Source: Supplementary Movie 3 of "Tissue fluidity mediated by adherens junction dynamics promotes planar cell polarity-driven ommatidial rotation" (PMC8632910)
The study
The authors film the developing eye of living Drosophila pupae, where clusters of photoreceptor cells (ommatidial pre-clusters) rotate among surrounding interommatidial cells, and test what the kinase Nemo (Nmo) does in this process.

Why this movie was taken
It shows one pre-cluster and its neighbours in a nemo loss-of-function mutant (nmo DB/P1), for comparison with control and Nmo gain-of-function movies. E-cadherin::GFP (grey) marks cell junctions; white lines are the computed cell outlines. Panels show the same cluster: top left, cluster photoreceptors in red (apical area); bottom left, interommatidial cells scored for division (green) or delamination (yellow in the paper's figures); top middle, selected interommatidial cells in random colours, to follow neighbour exchange; right, dots for current cell centroids, with lines for their paths. Confocal projections, one frame per 10 min, 24 frames; the printed clock (h:min) runs 00:00 to 03:50. About 22 °C. No scale bar visible.

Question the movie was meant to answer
Without normal Nemo function, how do the cluster's apical area and orientation change, and how do neighbouring cells divide, delaminate, exchange neighbours and move?

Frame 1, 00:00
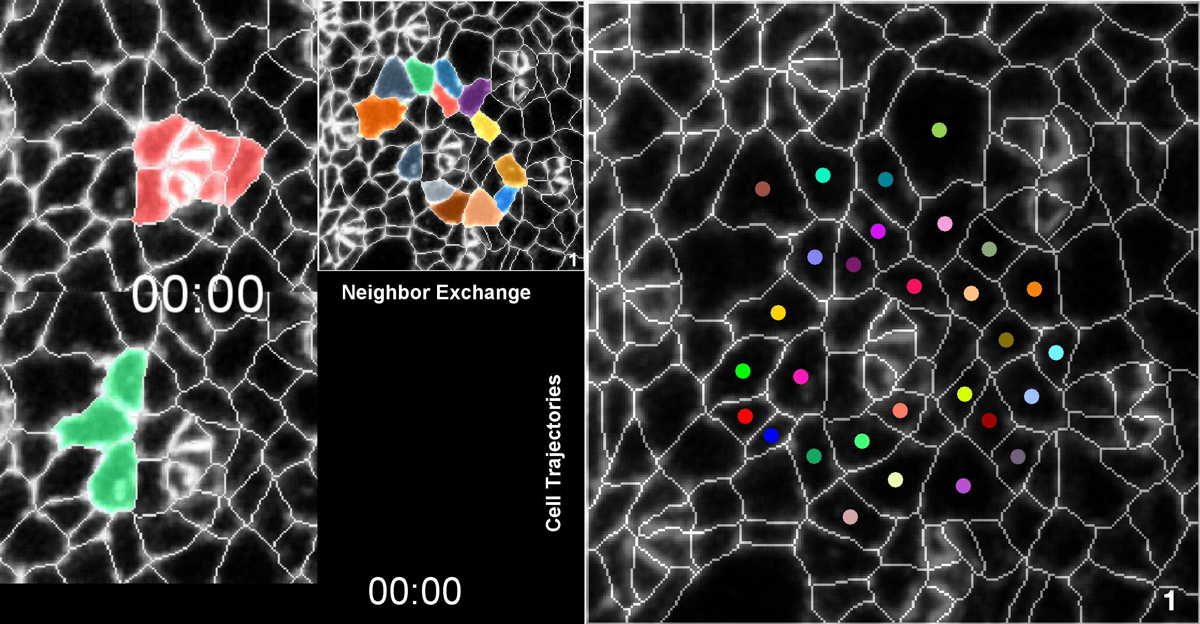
The subject is a sheet of apically joined epithelial cells, in which a photoreceptor pre-cluster sits among undifferentiated interommatidial cells. Normally, as known from other work, the cluster turns as a unit, eventually through 90°. Because E-cadherin junctions link it to its surroundings, turning requires those junctions to be remodelled while cluster cells stay together. Nemo promotes this rotation and has been linked to E-cadherin–β-catenin complexes. This mutant therefore tests whether weak Nemo function alters the cluster's apical area and turning, and whether its neighbours still divide, delaminate, exchange contacts and move.

At the start, the cluster is already assembled and cohesive: E-cadherin is concentrated on the short contacts between its inner photoreceptors, while its outer members keep broader apical faces, which gives a baseline for area and orientation. Interommatidial cells form a continuous but irregular mesh of very unequal apical sizes. A few are large and rounded, possibly preparing for mitosis, though size alone cannot show this. Three cells on one flank of the cluster are scored for division, and none is marked as delaminating. The cells followed for exchange form a partial ring around the cluster. The centroids have no paths yet, so rotation and neighbour movement cannot be judged from this frame.

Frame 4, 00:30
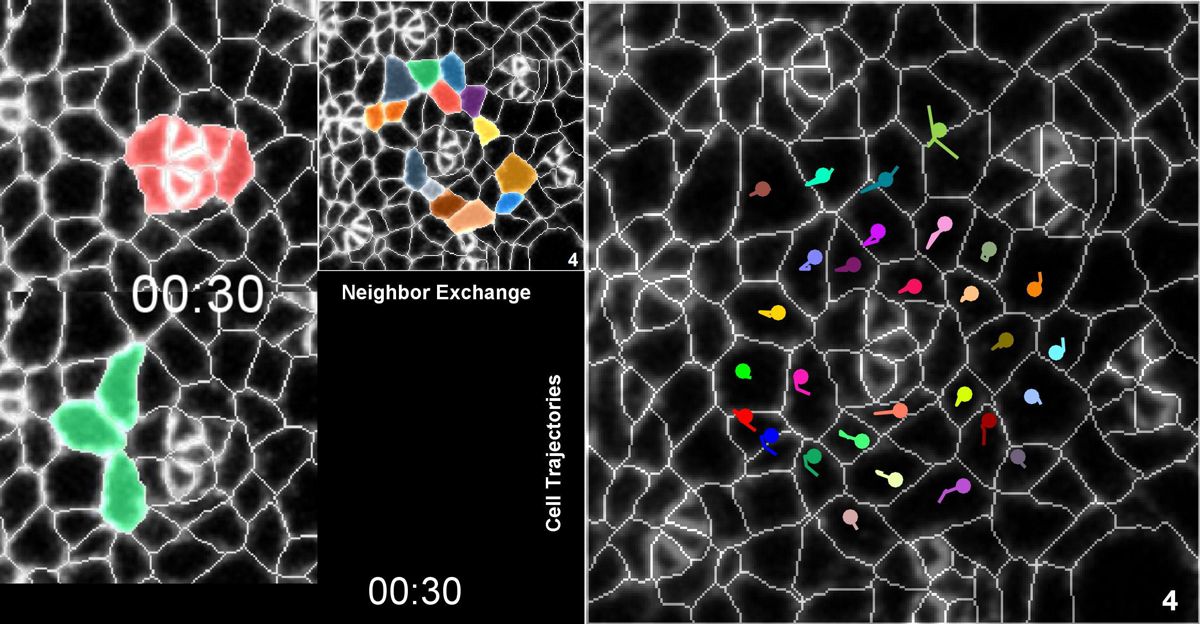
Interommatidial cells are dividing within the adherent sheet, so weak Nemo function has not stopped proliferation around the cluster; in normal eyes these undifferentiated cells pass through a synchronous second mitotic wave (PMC2267170). One cell of the followed ring splits into two adjacent daughters by 00:20. The large cell beyond the ring swells and rounds at 00:10, and by 00:30 smaller cells occupy its place and its path has forked. This supports the earlier suspicion of mitotic rounding. Another ring cell has enlarged and may follow, whereas the three cells scored for division have changed shape but remain undivided. No delamination is scored.

The photoreceptors stay joined through strong E-cadherin contacts around the inner pair, which by position should be R2 and R5. The line joining that pair straightens by roughly 20° by 00:20, but then holds, so this is a change in cluster shape rather than a continuing turn. Cluster area varies by only a few percent. The dots keep their starting positions, so movement reads outward along the lines. Most displacement is a shared sideways step by 00:10, probably tissue or stage drift. Later movements are short and varied, without coherent circulation around the cluster yet.

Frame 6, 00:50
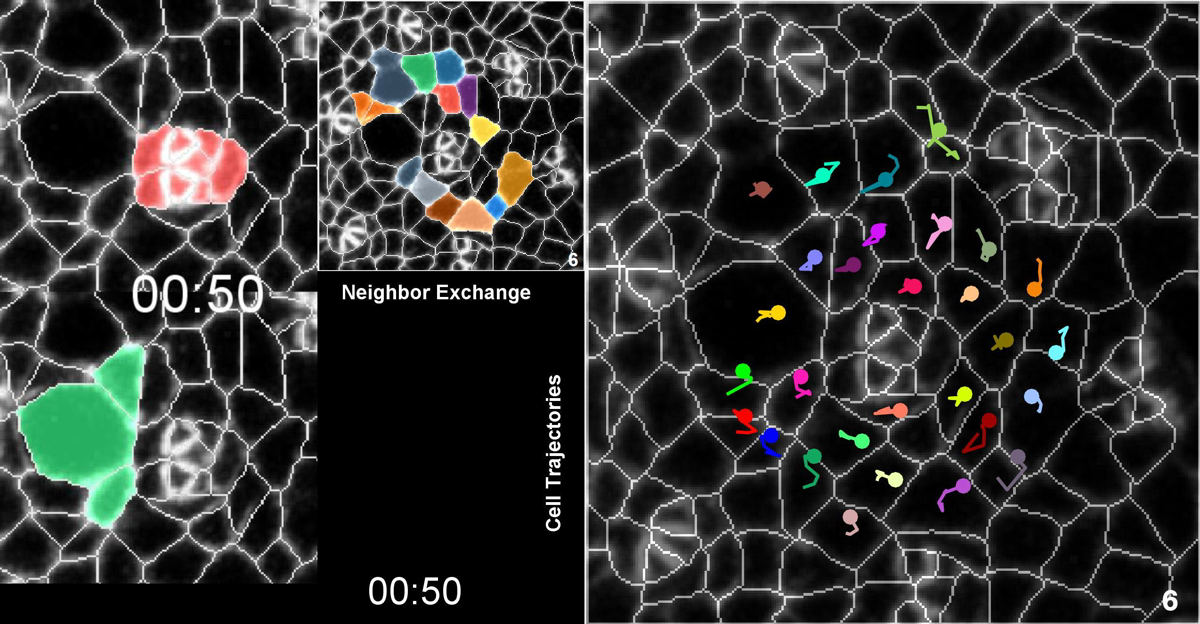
Division is spreading through the interommatidial cells next to the cluster. The ring cell suspected at 00:30 rounds to several times its apical area by 00:40, as does one across the ring. By 00:50 both have contracted to waisted profiles, consistent with cleavage. The middle cell of the three scored for division then swells to about three times its 00:30 area at 00:50, still undivided. Underneath, probably, rising internal pressure expands each apical face and a stiffened cortex rounds it, as inferred for other fly epithelia (PMC5460904), and a contractile ring then pinches it while junctions keep the sheet sealed.

The swelling cell broadens its face against the cluster and separates its two scored companions. Both have less apical area than at 00:30, but one had already shrunk most by 00:40, before the main swelling, so compression can explain only part of the loss. Mitosis can thus deform cells and contacts locally without driving rotation.

The photoreceptor cluster loses about 15% of its area since 00:30, but its inner junctions keep their orientation. Nearby paths bend individually, without shared circulation, and no delamination is scored.

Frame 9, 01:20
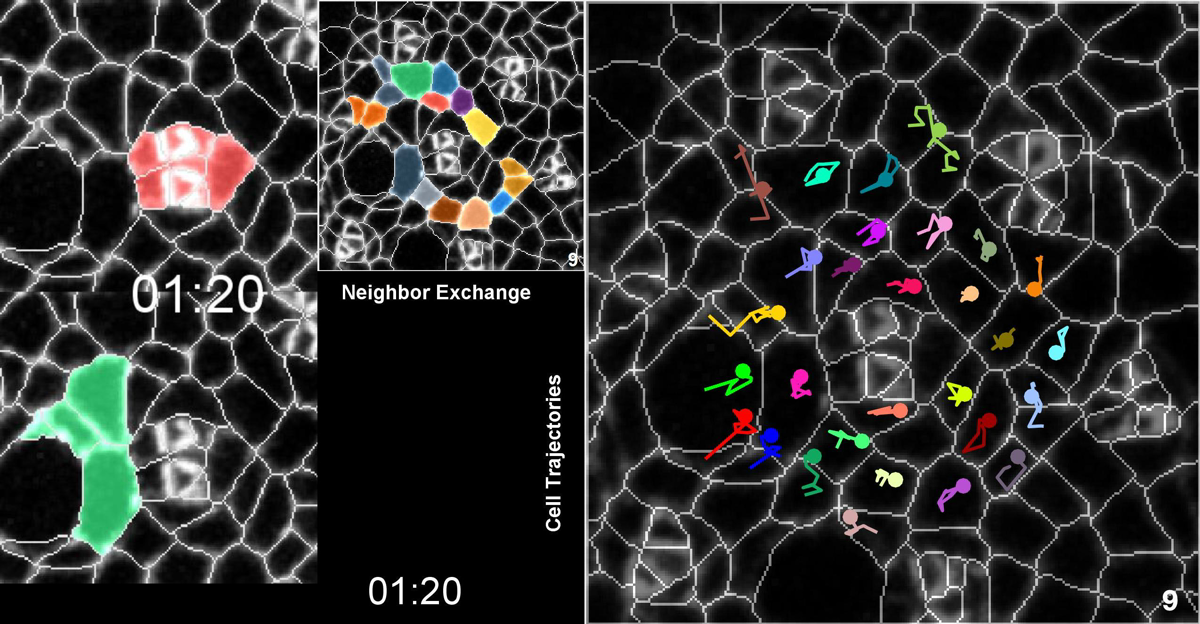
The middle cell scored for division completes mitosis while its neighbour enters the same cycle of rounding. Its apical face contracts sharply by 01:00, and a junction separates two unequal daughters at 01:10. By 01:20 they are narrow wedges, squeezed beside an adjacent cell that has abruptly rounded up. Another swells farther from the cluster. Both scored companions now exceed their 00:30 areas, one nearly twofold, so they are doing more than recovering from compression and may be growing toward mitosis themselves.

This division also changes contacts. At 01:00 the dividing cell still touches the cluster; by 01:10 its inner daughter has drawn back, and the two companions meet across the gap, a local neighbour exchange at the cluster's edge. The followed ring shows no such change: its two waisted cells have simply resolved into daughter pairs.

The photoreceptor cluster recovers a little apical area, mainly as an outer member broadens, but its inner junctions do not turn. The longest new paths lie around the divisions, consistent with local displacement rather than circulation. No delamination is scored.

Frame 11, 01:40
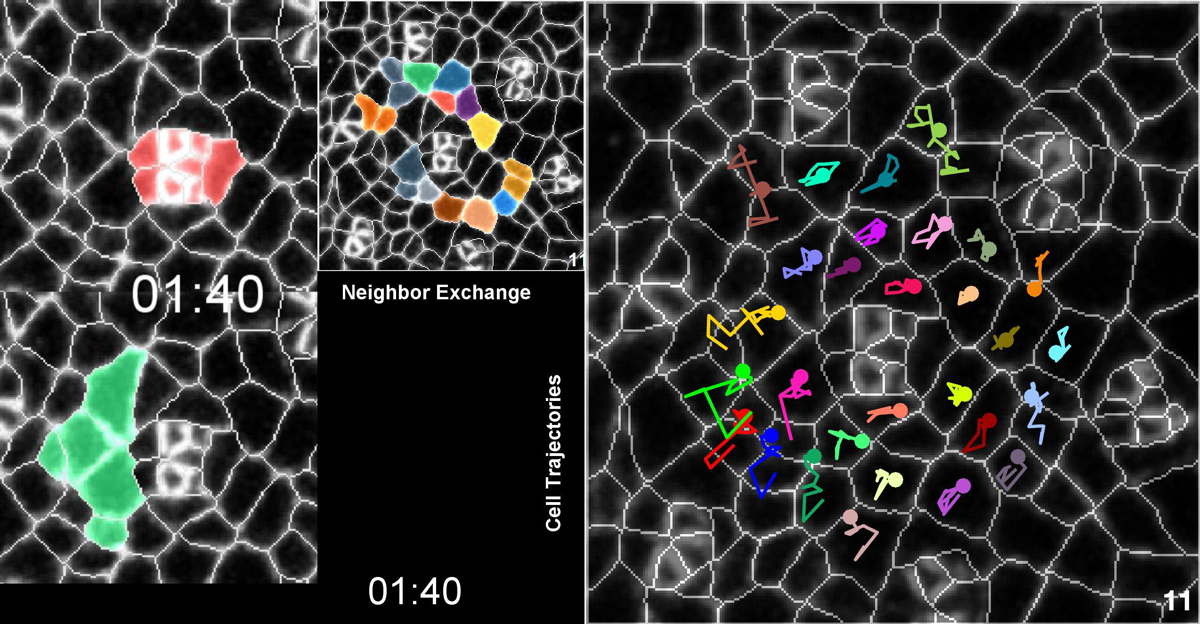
The second of the three scored cells, the companion on the far side of the first divider, goes through mitosis here. It swells against the cluster's flank at 01:30, then by 01:40 its apical face contracts and a junction separates a large daughter from a small one. Its path forks accordingly. Its gain in area up to 01:20 was therefore probably early mitotic swelling.

The unscored rounded neighbour collapses into smaller cells by 01:30, and the swollen cell farther out also loses its rounded profile. The first divider's wedge-shaped daughters then broaden, probably because that pressure is gone, while E-cadherin-rich contacts hold the scored family together.

The photoreceptor cluster contracts by about 15%, to roughly 70% of its starting area. Inside it, the two small wedge cells behind the R2/R5 pair begin to strengthen their E-cadherin contacts from 01:30. By position these are probably R1 and R6, the pair that normally joins the five-cell cluster next (PMC6731590), so assembly seems to be proceeding with weak Nemo function. One outer member skews at 01:30 but retracts by 01:40, and the inner contacts keep their orientation, so even an adjacent mitosis does not turn the cluster. No delamination or new neighbour exchange is clear.

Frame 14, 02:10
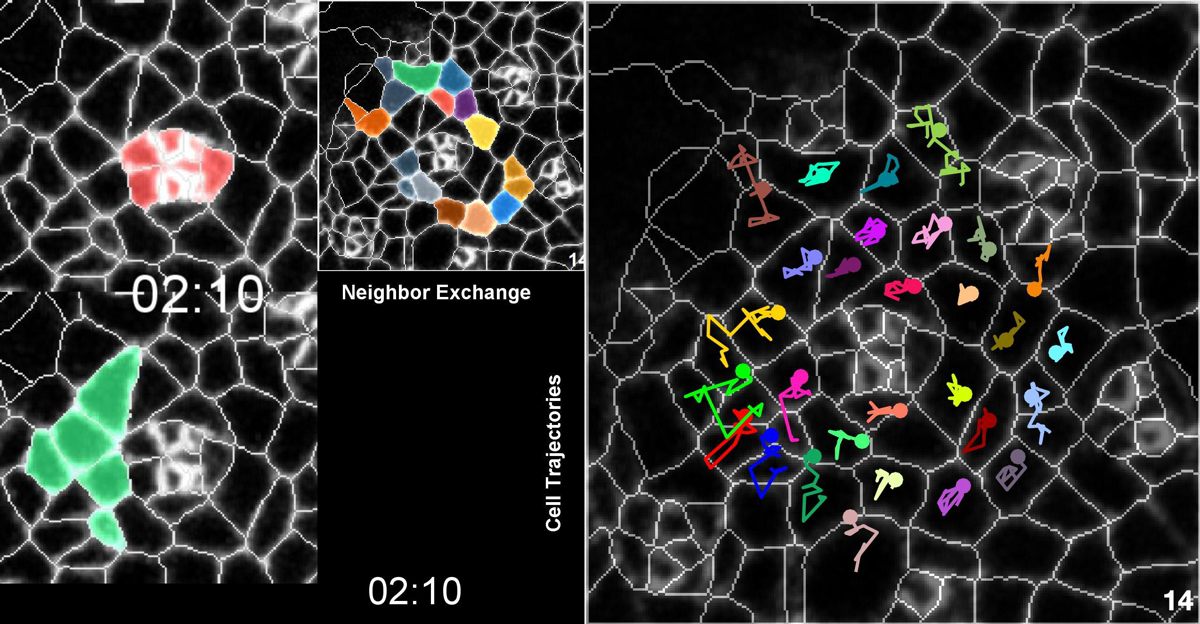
The photoreceptor cluster is probably completing a new tier of cells. By 02:00 the small pair behind R2 and R5, probably R1 and R6, is outlined by E-cadherin as strong as that of the older pair, and the wedge-shaped cell between the pairs, probably R8, becomes the point where contacts converge. Recruitment explains this better than a mere shift of tension. One outer member narrows at 01:50 and rebroadens, area stays near 70% of the start, and the outline tilts slightly at 02:10, too briefly to call rotation.

The second divider's daughters are settling back into the sheet. The larger one loses apical area by 02:00, and the smaller narrows almost to a point at 01:50, then partly reopens by 02:10 with E-cadherin signal crowded around its small face. Newly formed junctions probably still pull on it; early delamination is possible, but the cell persists and is not scored for it. The first divider's daughters keep broad faces, and the inner one seems to regain a narrow contact with the cluster at 02:00. The third scored cell remains undivided.

Neighbour paths stay short and uncoordinated. Apical signal fades beyond the ring at 02:10, so distorted outlines there are not evidence of neighbour exchange.

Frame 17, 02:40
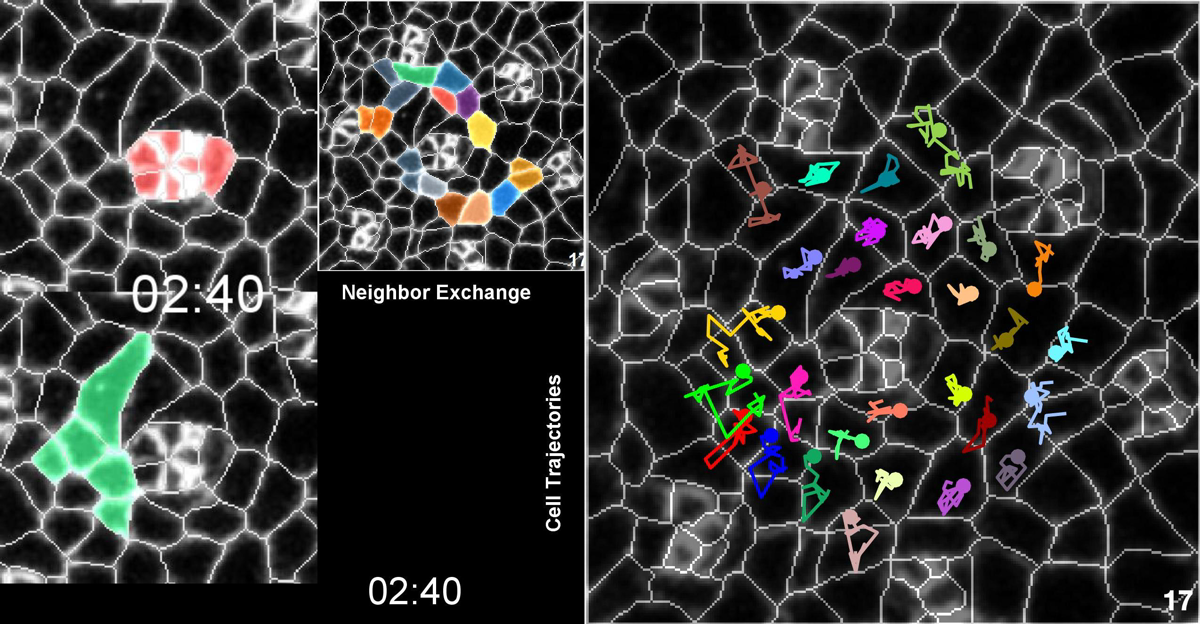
The second divider's small daughter recovers apical area instead of leaving the sheet. It widens by 02:30 to about three times its 01:50 face and stays open at 02:40, so the delamination I considered at 02:10 now looks unlikely. Its sister briefly stretches along the cluster and then rounds, while the first divider's daughters fluctuate and end smaller. Fresh junctions probably keep trading tension. The third scored cell elongates and gains about a quarter in area from 02:20 without rounding, which may be the start of its own mitotic swelling. Its tip meets the divided family at an E-cadherin-rich vertex beside the cluster, where contacts can switch easily.

Inside the cluster, the contacts look star-like, converging near a common centre by 02:40. This fits the probable R1/R6 pair now being built in around R8, and the whole cluster keeps tightening, to nearly 65% of its starting area. The long axis still has not turned.

Apical signal has returned beyond the ring, showing the distorted followed pair as two adjacent cells. Neighbour paths remain short and back-and-forth, without circulation, and no delamination is scored.

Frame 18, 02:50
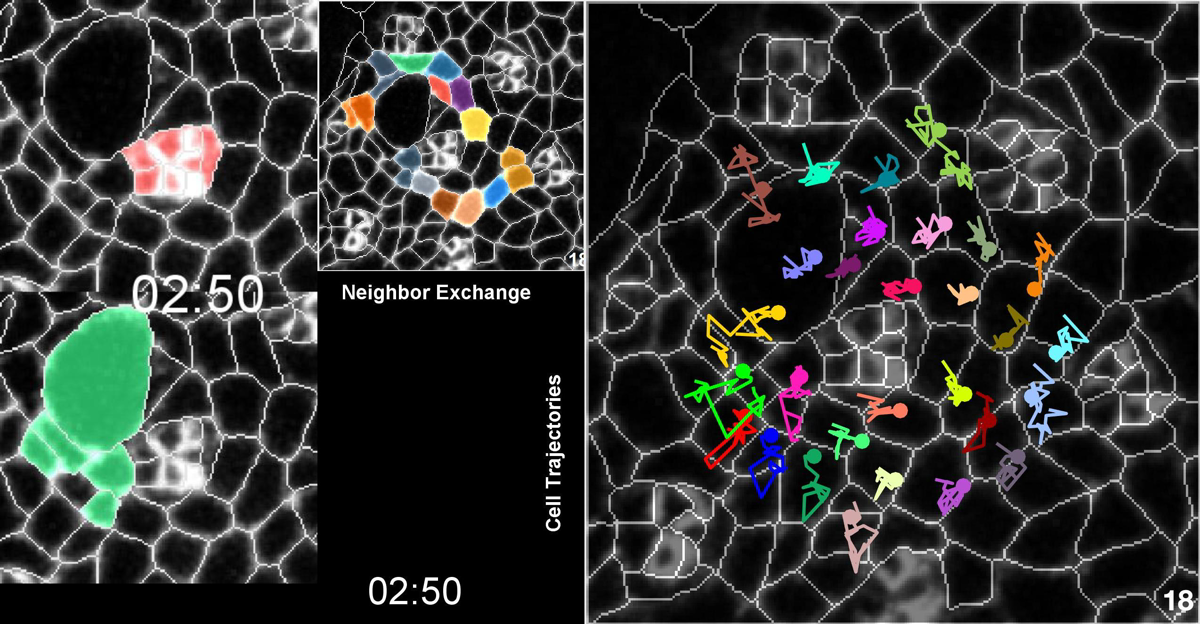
The third scored cell now enters mitosis, swelling from an elongated profile into a smooth, rounded face nearly three times its former apical area within one 10-minute interval. As with its companions, internal pressure and cortical tension probably drive the swelling, and no cleavage is visible yet.

The neighbours absorb this expansion. The first divider's daughters flatten into narrow strips against the swollen cell, and ring cells on its far side thin and curve around it. The sheet stays closed, although E-cadherin looks somewhat weaker along the rounded cell's border than along other junctions. In the fly wing epithelium, rounding cells lower their E-cadherin (PMC7132200), which may happen here too or may only reflect stretched junctions.

The photoreceptor cluster also deforms. Its near outer member is drawn to a point toward the mitotic cell, its outline becomes skewed and about a tenth smaller, and the star-like inner contacts become less symmetrical. The resulting tilt, about 15°, coincides with the swelling, so it is probably local distortion; whether it reverses after cleavage will test this against true rotation. No delamination is scored.

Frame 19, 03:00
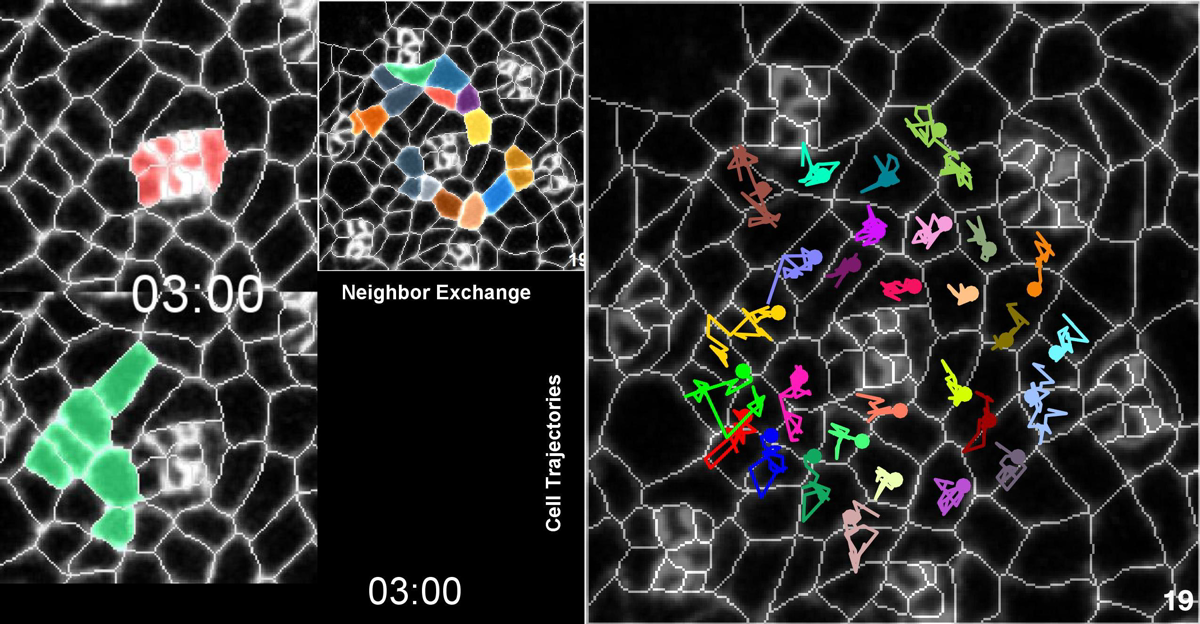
The third scored cell has completed the division that began with its swelling at 02:50. Its huge rounded face has collapsed into two modest daughters joined by a short contact, one rounded against the first divider's family and the other elongated away from it. Furrowing fell between frames, but a contractile ring probably pinched the cell while its junctions kept the sheet sealed. All three scored cells have now divided into six persistent daughters, so weak Nemo function has not blocked division here.

The neighbours spring back. The first divider's flattened daughters widen, the second divider's larger daughter expands, and thinned ring cells reopen. An unscored cell reaches down between the new daughters and the cluster and touches the second divider's larger daughter, so the third family loses its contact with the photoreceptors. Division has again allowed a local exchange of neighbours, without circulation around the cluster.

The photoreceptor cluster loses its drawn-out point, supporting the view that mitosis distorted it, but it does not regain area and remains a little over half its starting size. Its slant also remains, so reversal is incomplete and sustained rotation is still not shown. No delamination is scored.

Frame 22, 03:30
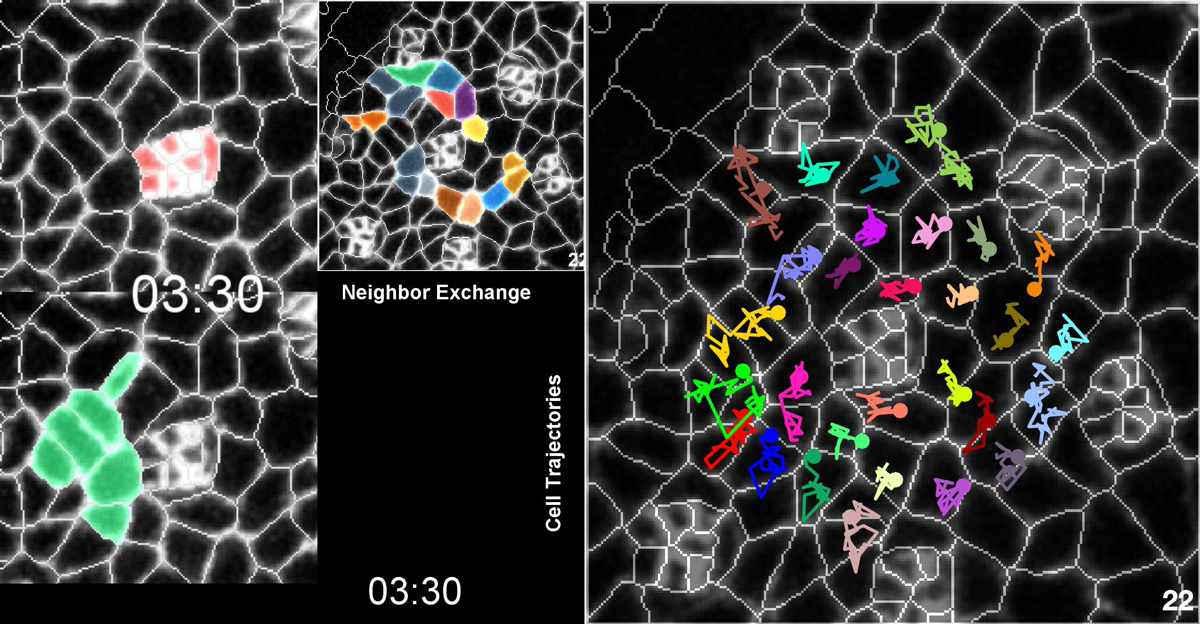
The third divider's outlying daughter loses more than half its apical area by 03:20 while the rest of the divided family trades area back and forth. It shortens by 03:10 and is a thin sliver through 03:30, with strong E-cadherin signal along its borders. Junction tension and pressure from neighbours are probably squeezing it; early delamination is possible, but it persists and is scored only for division, and the second divider's small daughter recovered from a similar narrowing. Its sister is flattened at 03:10, rounds at 03:20 and narrows again, as expected of new junctions still balancing tension.

A large unscored cell beyond the family, swollen through 03:10, loses its rounded profile by 03:20, probably by dividing.

The photoreceptor cluster keeps contracting, to about half its starting area, as E-cadherin signal intensifies through it. Its outermost cell behind R1 and R6, in the place of the future R7, narrows and brightens, so it may be joining. The slant of about 15° persists half an hour after the neighbour's cleavage, so mitotic distortion alone may not explain it, but it has not grown into a turn. Neighbour paths stay short, without circulation; contacts beside the cluster meet near a vertex and may still be switching. Fading signal makes the outermost outlines unreliable.

